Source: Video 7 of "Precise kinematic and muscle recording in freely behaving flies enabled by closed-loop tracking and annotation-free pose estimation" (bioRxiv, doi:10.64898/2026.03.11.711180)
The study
The authors build a camera system that follows an untethered adult Drosophila in a small arena, filming its behaviour and its leg muscles together through the intact cuticle, and software that finds body parts without hand labelling.

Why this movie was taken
To try the system on the long-tendon muscles, which lie in the femur and act on the claws through a tendon. GMR74F07-GAL4 drives the calcium sensor GCaMP8m (brighter when calcium rises) in them. A small motor vibrates the arena at intervals. Top left: infrared behaviour image. Top middle: muscle fluorescence. Top right: fluorescence with computed leg masks, one colour per leg; darker mask pixels are the brightest ones, used for measurement. Bottom: ΔF/F0 traces in matching colours, one per leg, drawn in full from the start, with a moving time cursor; yellow bands are vibration-on periods. The paper's muscle recordings are at 33 Hz. The axis numbers are too small to read and there is no scale bar.

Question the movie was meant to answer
Does fluorescence in the leg muscles change when the arena vibrates, in which legs and when, and does the fly move?

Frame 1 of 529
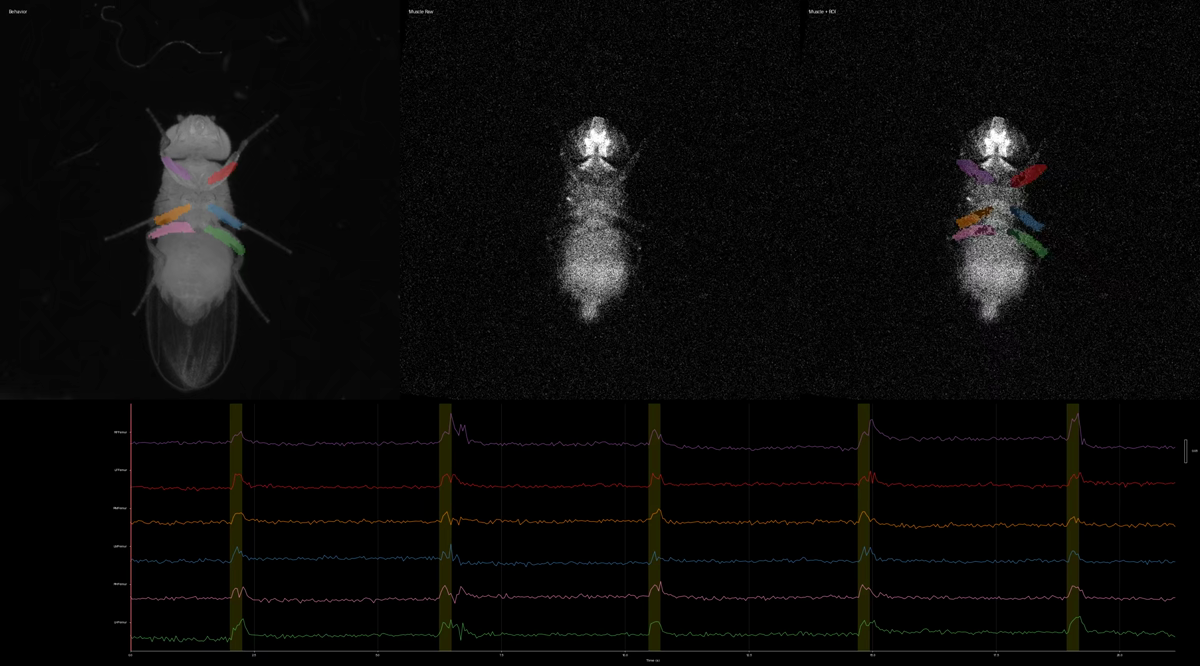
The long-tendon muscles in each femur pull a tendon running down the leg to the claws, so their contraction curls the claws and helps the fly grip. Motor neurons, glutamatergic in flies, depolarise the muscle fibres, and calcium released inside the fibres triggers contraction. GCaMP8m reports that calcium, not force itself. Substrate vibration is known from other work to excite the club neurons of the femoral chordotonal organ, a stretch and vibration sensor in the same leg segment. In the wiring diagram of the front leg, club neurons make no direct synapses onto leg motor neurons and send most of their output to neurons linking nerve-cord segments and the brain, but they do reach the long-tendon motor neurons indirectly and weakly, a route proposed to support freezing (PMC12048489). The experiment asks whether shaking the floor recruits this grip muscle, and whether all legs respond together.

At this moment the fly is standing, before the first vibration, with all six legs spread and the wings folded over the abdomen. The femoral muscles seem to be at a low resting calcium level: the femora barely stand out from background, and the traces begin nearly flat. The much brighter head and abdomen do not report leg muscle activity; autofluorescence or expression elsewhere could explain them. The pre-drawn traces already show rises around each of five vibrations in all six legs. Since the femora overlie a glowing body, displacement could contribute to those rises, so posture must be checked alongside them.

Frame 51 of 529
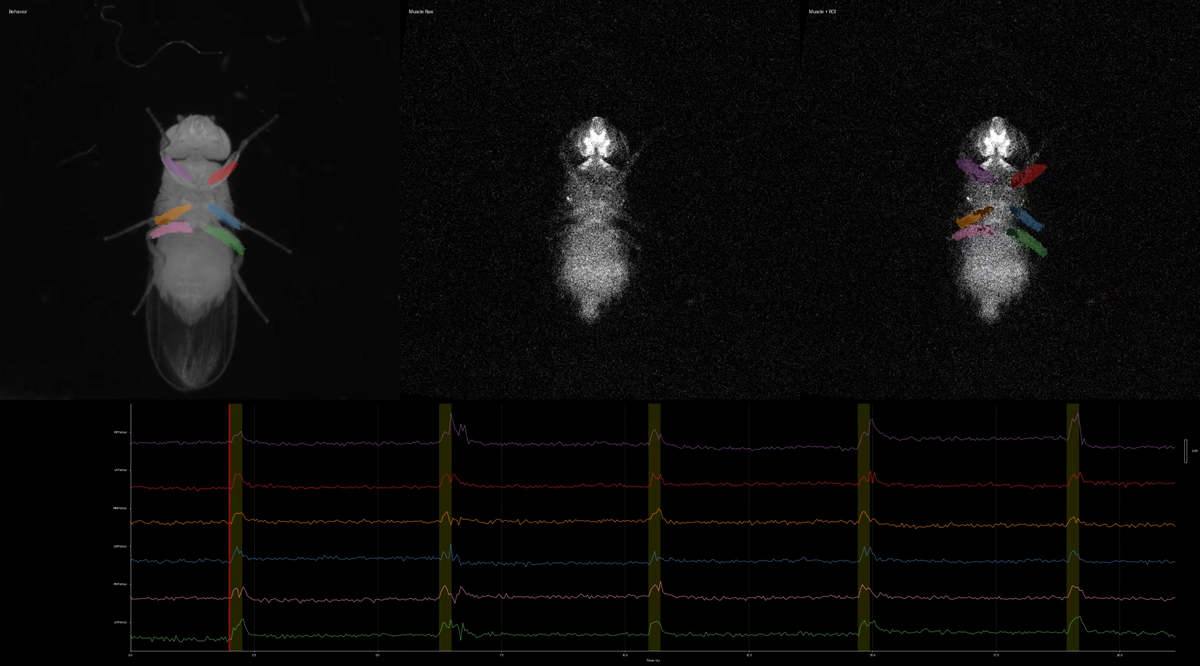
The fly stays in its quiet stance right up to the first vibration: legs, body and folded wings hold the same posture throughout, and the cursor has only just reached the start of the first vibration-on period. Over this wait the long-tendon muscles show no distinct calcium transient in any leg. The femora remain barely visible and the six traces only fluctuate around baseline, so quiet standing here seems to need no phasic bursts of claw pulling. Steady, low-level grip is not excluded, because ΔF/F0 divides out constant calcium and a weak tonic signal could be lost in the noise.

This stillness is a useful control. With the fly motionless, the baseline noise cannot come from stepping, and the traces rise only after the cursor's present position, inside the vibration period. The muscles therefore enter the stimulus without an evident spontaneous burst already under way.

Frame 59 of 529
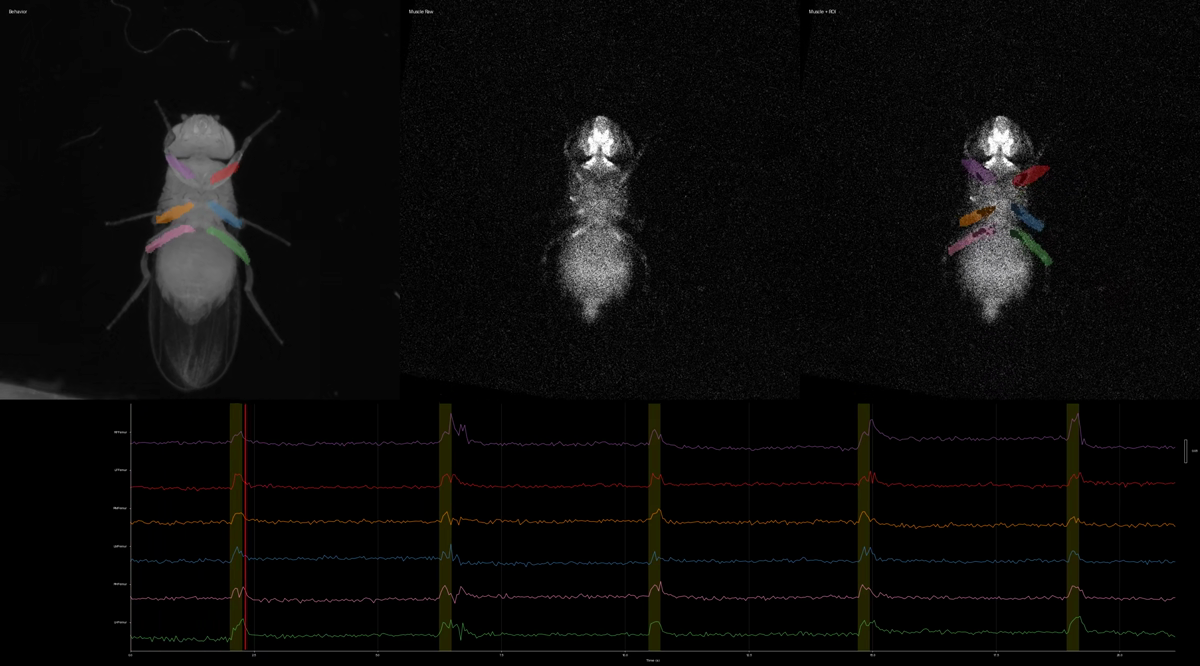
The first vibration recruits the long-tendon muscles of all six legs. Calcium signal climbs in every trace within a frame or two of vibration onset, and paired patches brighten at the body ends of the femora while the fly still holds its original stance. Only afterwards does the left hind leg reposition outward and backward, followed two frames later by the right. This order makes displacement an unlikely cause of the initial rise. The right hind trace dips just before its foot moves and rebounds once it is down, as if the claws let go for the swing and then gripped again, although the femur also changes position against the glowing abdomen.

The front and middle legs apparently stay planted while the body shifts rearward over them, as floor marks and feet move forward together relative to the body. The fly is therefore probably bracing and widening its hind support rather than walking away, with claw pulling securing its grip. Vibration-sensitive chordotonal input could drive this, but the recording does not identify the pathway. Just after vibration ends, the front and middle signals have fallen by about half or more, while both hind femora are still clearly bright and the left hind trace has only just passed its peak. The response is brief but lingers longest in the legs that stepped.

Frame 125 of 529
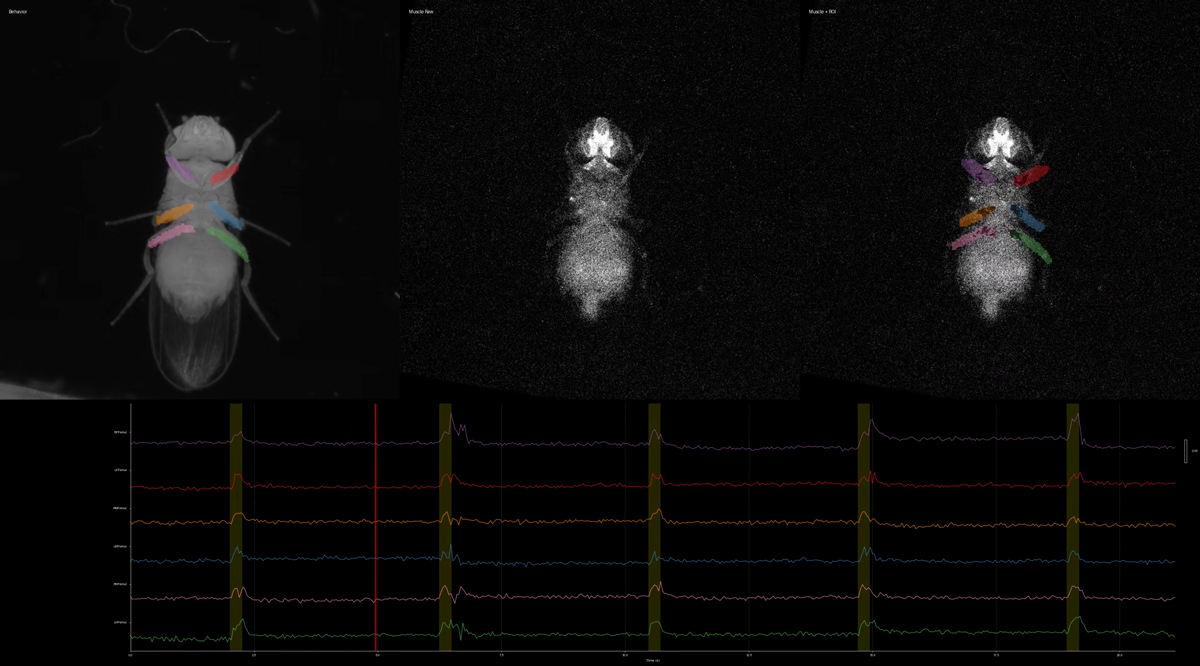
The long-tendon muscles rest between vibrations. The hind-leg signals finish fading within a few frames, and then no leg shows another calcium transient comparable to the first response; the six traces fluctuate near baseline up to the cursor, with the femora dim again. The hind feet settle slightly inward soon after the stimulus, without a clear calcium burst. The fly then stands still in its widened hind stance, with no sign of walking.

Because this new stance outlasts the muscle response, holding it does not seem to need a sustained rise in long-tendon calcium. Passive claw and pad attachment, other leg muscles, or tonic activity too weak to resolve here could maintain it. The recruitment therefore looks tied to the disturbance itself, probably a transient reflex-like drive that ends when the vibratory input stops. The small offset in the left hind baseline compared with before vibration is ambiguous, since the femur now lies differently against the glowing body.

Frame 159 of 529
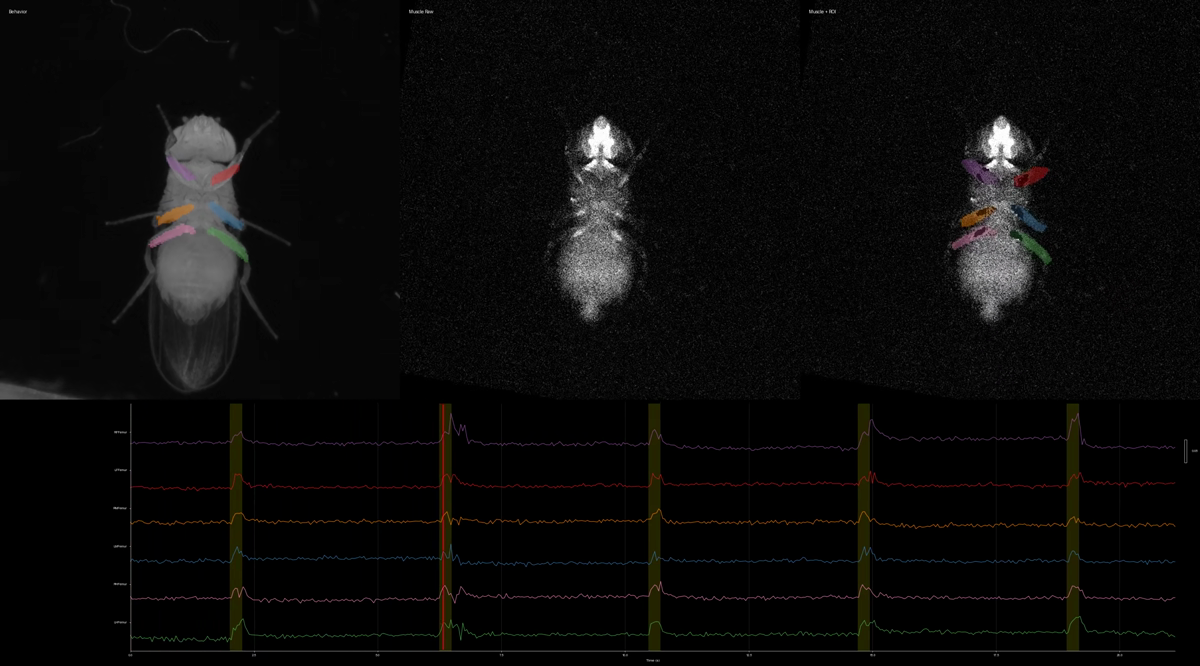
The second vibration recruits the long-tendon muscles again, after they had stayed near resting calcium through the rest of the quiet interval. All six traces are already rising in the early part of the vibration, and bright patches of GCaMP8m signal stand out in the middle and hind femora, mostly near their body ends, where active fibres probably lie densest or are least obscured. The abdomen does not brighten with them, which argues against a general change in illumination.

The fly has not visibly stepped: all six feet and the widened hind stance are essentially unchanged. The rise therefore precedes any repositioning, strengthening the view that vibration drives claw pulling directly, rather than through stepping. Recruitment from this new stance also shows that the response neither depends on the original posture nor disappears after one exposure. Fast, near-simultaneous onset fits a shared sensory drive, probably through leg mechanosensors, though a startle command from the brain could also contribute.

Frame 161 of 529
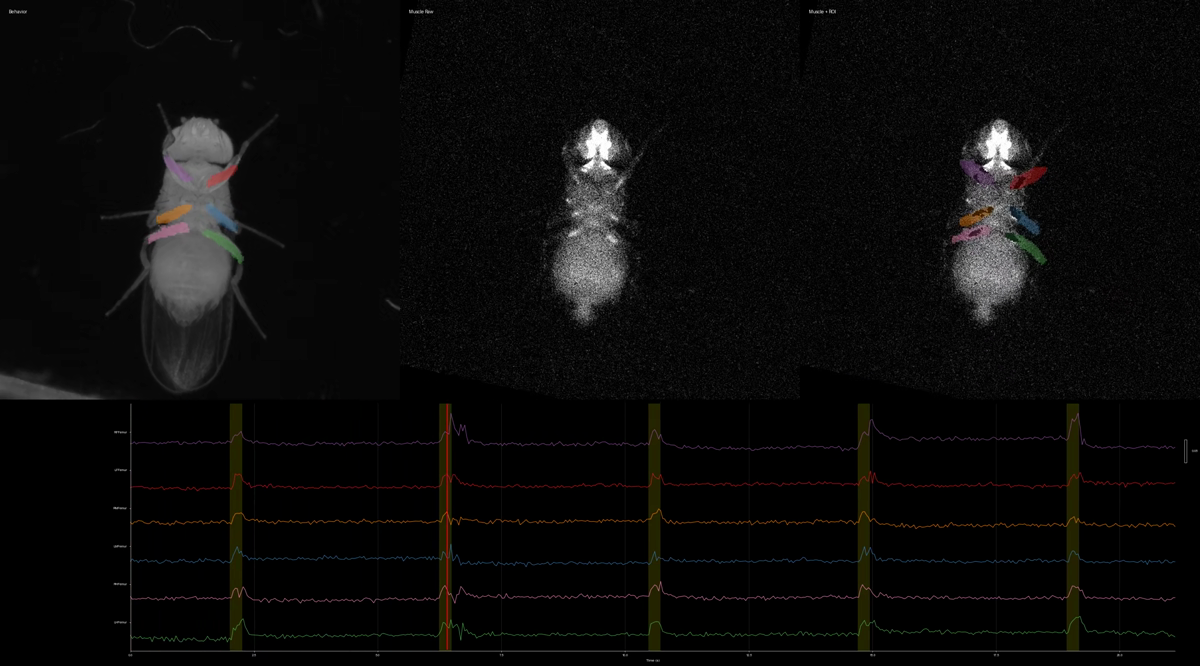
The long-tendon muscles stay recruited as the vibration continues, and the fly holds its ground. All six traces remain above their pre-stimulus level at the cursor, and the GCaMP8m patches near the body ends of the hind femora are still bright. Front femora of both sides also show short streaks, clearest midway through this interval, so claw pulling is probably engaged in every leg rather than in the hind legs alone.

No foot has visibly stepped. The body, feet and floor marks turn together by a few degrees, which fits rotation of the tracked view rather than the fly turning. Sustained calcium without stepping again argues that the early response is a grip or bracing contraction, not a by-product of locomotion. Small differences between legs are within noise. The largest front-leg peak, on the top trace, still lies ahead, so its relation to movement remains open.

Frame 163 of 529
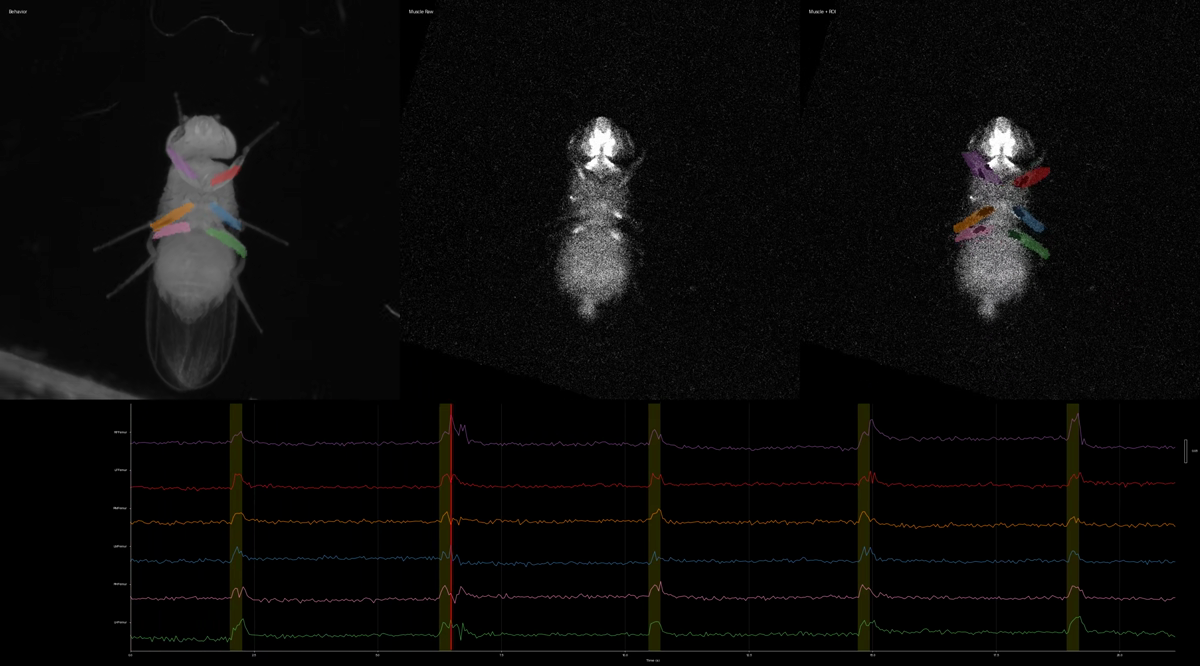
The fly now moves from bracing to adjusting its stance. As the second vibration ends, the right middle leg steps backward, while the other five feet stay essentially planted. The step falls late in the interval. The body also shifts slightly rearward and turns a few degrees toward its right side relative to the floor marks and arena wall, stretching the right front femur forward over its planted foot.

The long-tendon muscles now differ between legs. In the stepping right middle leg the trace has dropped back to baseline and the GCaMP8m patch is hardly visible, as expected if its claws let go for the swing. In the planted left middle leg, opposite it, the trace jumps to its highest point of the whole response and the patch is bright; both hind patches also persist. The left middle leg probably takes up load that its partner sheds, though the movie does not measure load.

The right front trace also reaches its highest point of this response about now. The body's pull against this planted leg may increase claw pulling, but the femur's changed position beside the bright head could also add signal. As in the first response, recruitment came before stepping, so movement cannot explain the initial rise, only possibly these late peaks.

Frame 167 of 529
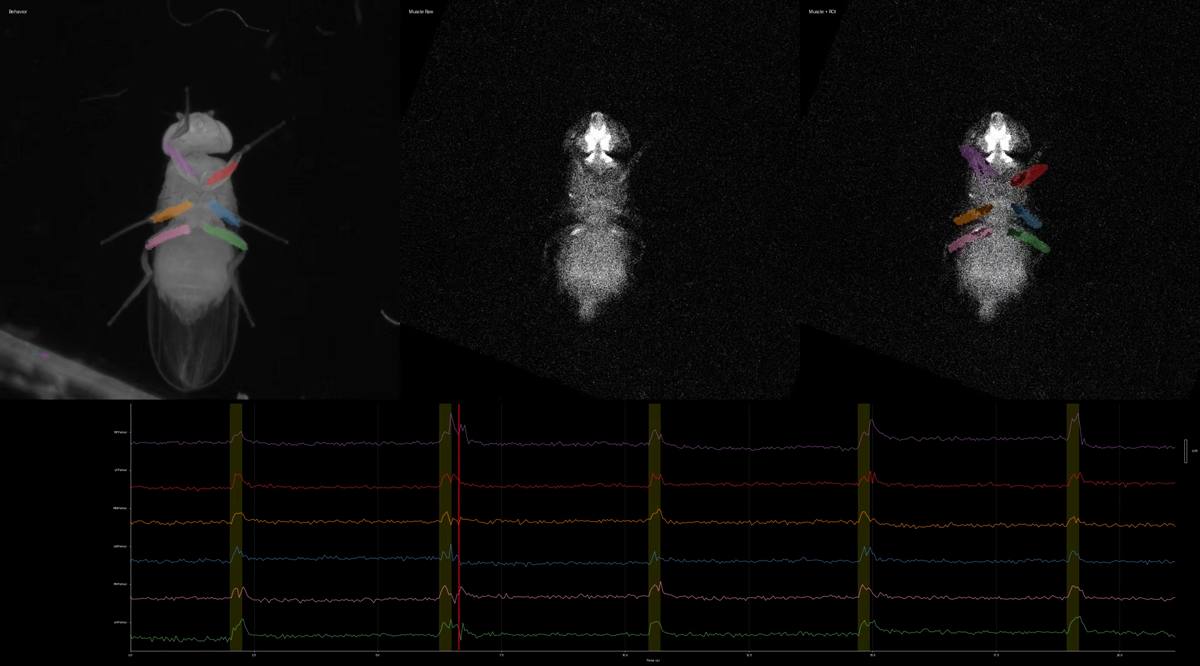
The fly continues to adjust its stance after the second vibration ends. Now the right hind leg steps: its femur swings backward from beside the middle femur and the foot lands farther back, while the other five feet stay essentially planted. The body drifts slightly rearward, toward the arena wall, so both right legs have now widened the support behind the fly.

The long-tendon muscles do not relax together. The right hind trace sinks to baseline a frame before its foot moves, then climbs again once the foot is down. Meanwhile the planted left front leg rises to a second peak and the left hind leg stays near its vibration level until about the step, then declines. This fits claws releasing for the swing and regripping at landing, with the planted left legs probably holding the fly meanwhile.

A streak also flashes along the right hind tibia as the leg extends and fades a frame later, with the leg in nearly the same place. The tibia lies clear of the glowing body, so this brief signal is hard to explain by overlap; it is probably from tibial fibres serving the same claw tendon, although their identity is not shown. Calcium can thus rise without ongoing vibration, around stepping.

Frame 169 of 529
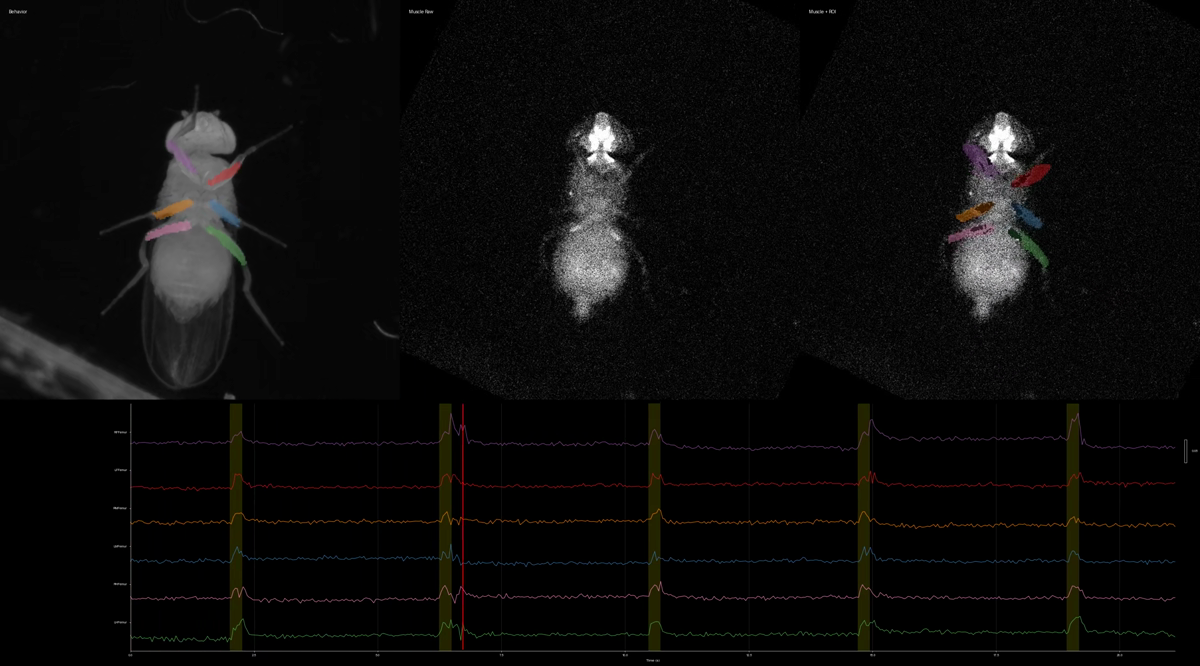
The left hind leg now takes its turn, so the fly completes its wider rear support one leg at a time. It swings outward and backward early in the interval, two frames after the right hind step, and its femur then angles farther back while the other feet stay essentially planted. The body turns slightly toward its right side over those feet, which fits continued stance correction rather than walking.

The long-tendon muscle signal follows the legs one by one. The right hind trace keeps rising to a second peak after its own foot has landed, just as the left hind leg is in the air. The left hind trace falls to baseline as that leg swings and recovers one frame later, when the GCaMP8m patch reappears at its femur base and a streak marks its tibia. The dimming comes while the left hind femur still lies in its old position, so displacement is unlikely to cause the dip, though it may add to the recovery. The right front trace also starts a second rise in its planted, stretched leg. Repetition on the opposite side strengthens the release-and-regrip idea: claw pulling probably drops for swing and returns with loading.

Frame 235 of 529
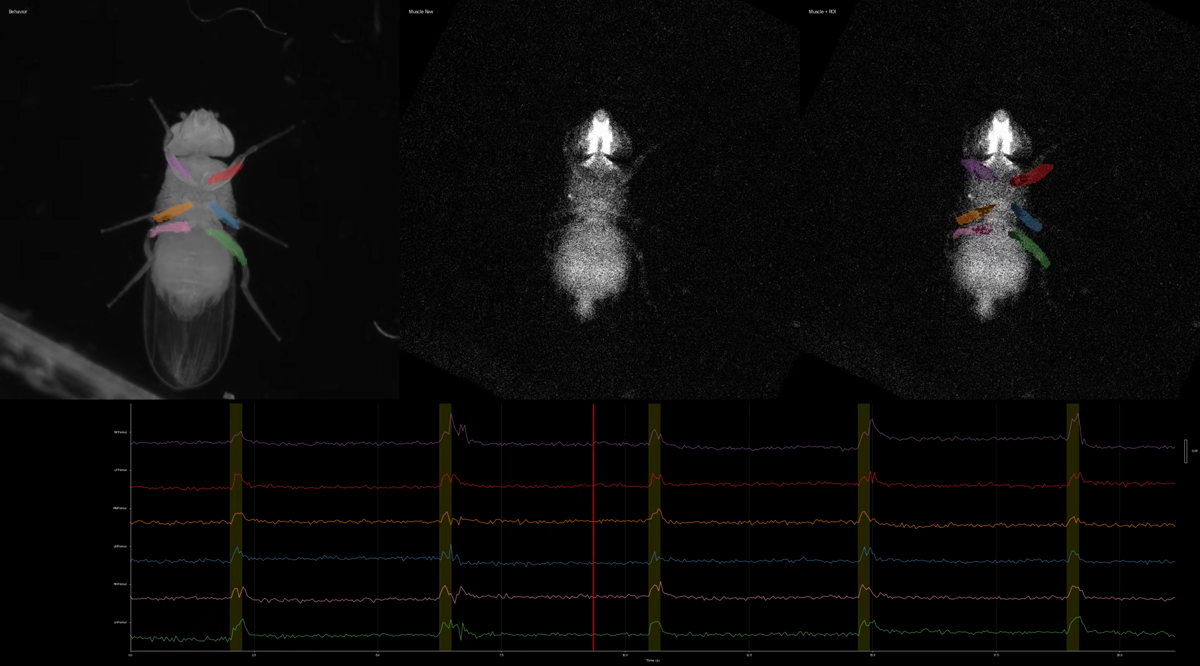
The fly finishes its stance correction and returns to quiet standing. Early in the interval the right front leg swings outward from in front of the head, relieving the stretched posture left when the body shifted back over its foot. The other feet stay nearly in place, and there is no walking afterward.

The long-tendon muscles relax at about the same time. The GCaMP8m patches at the hind femur bases fade, and all six traces settle near baseline with no further burst comparable to the vibration responses. The right front trace loses more than half its height one frame before that leg moves, while its femur still lies beside the bright head, and only the remainder as it swings clear. Its late double peak was therefore probably mostly claw pulling, let go just before the swing, with a smaller part from overlap with the head.

Late in the wait the fly extends its proboscis: the mouthparts push forward beyond the head and the bright head structure lengthens with them, then they draw back almost completely by the end. The leg traces stay flat, so this movement does not visibly recruit the grip muscles.

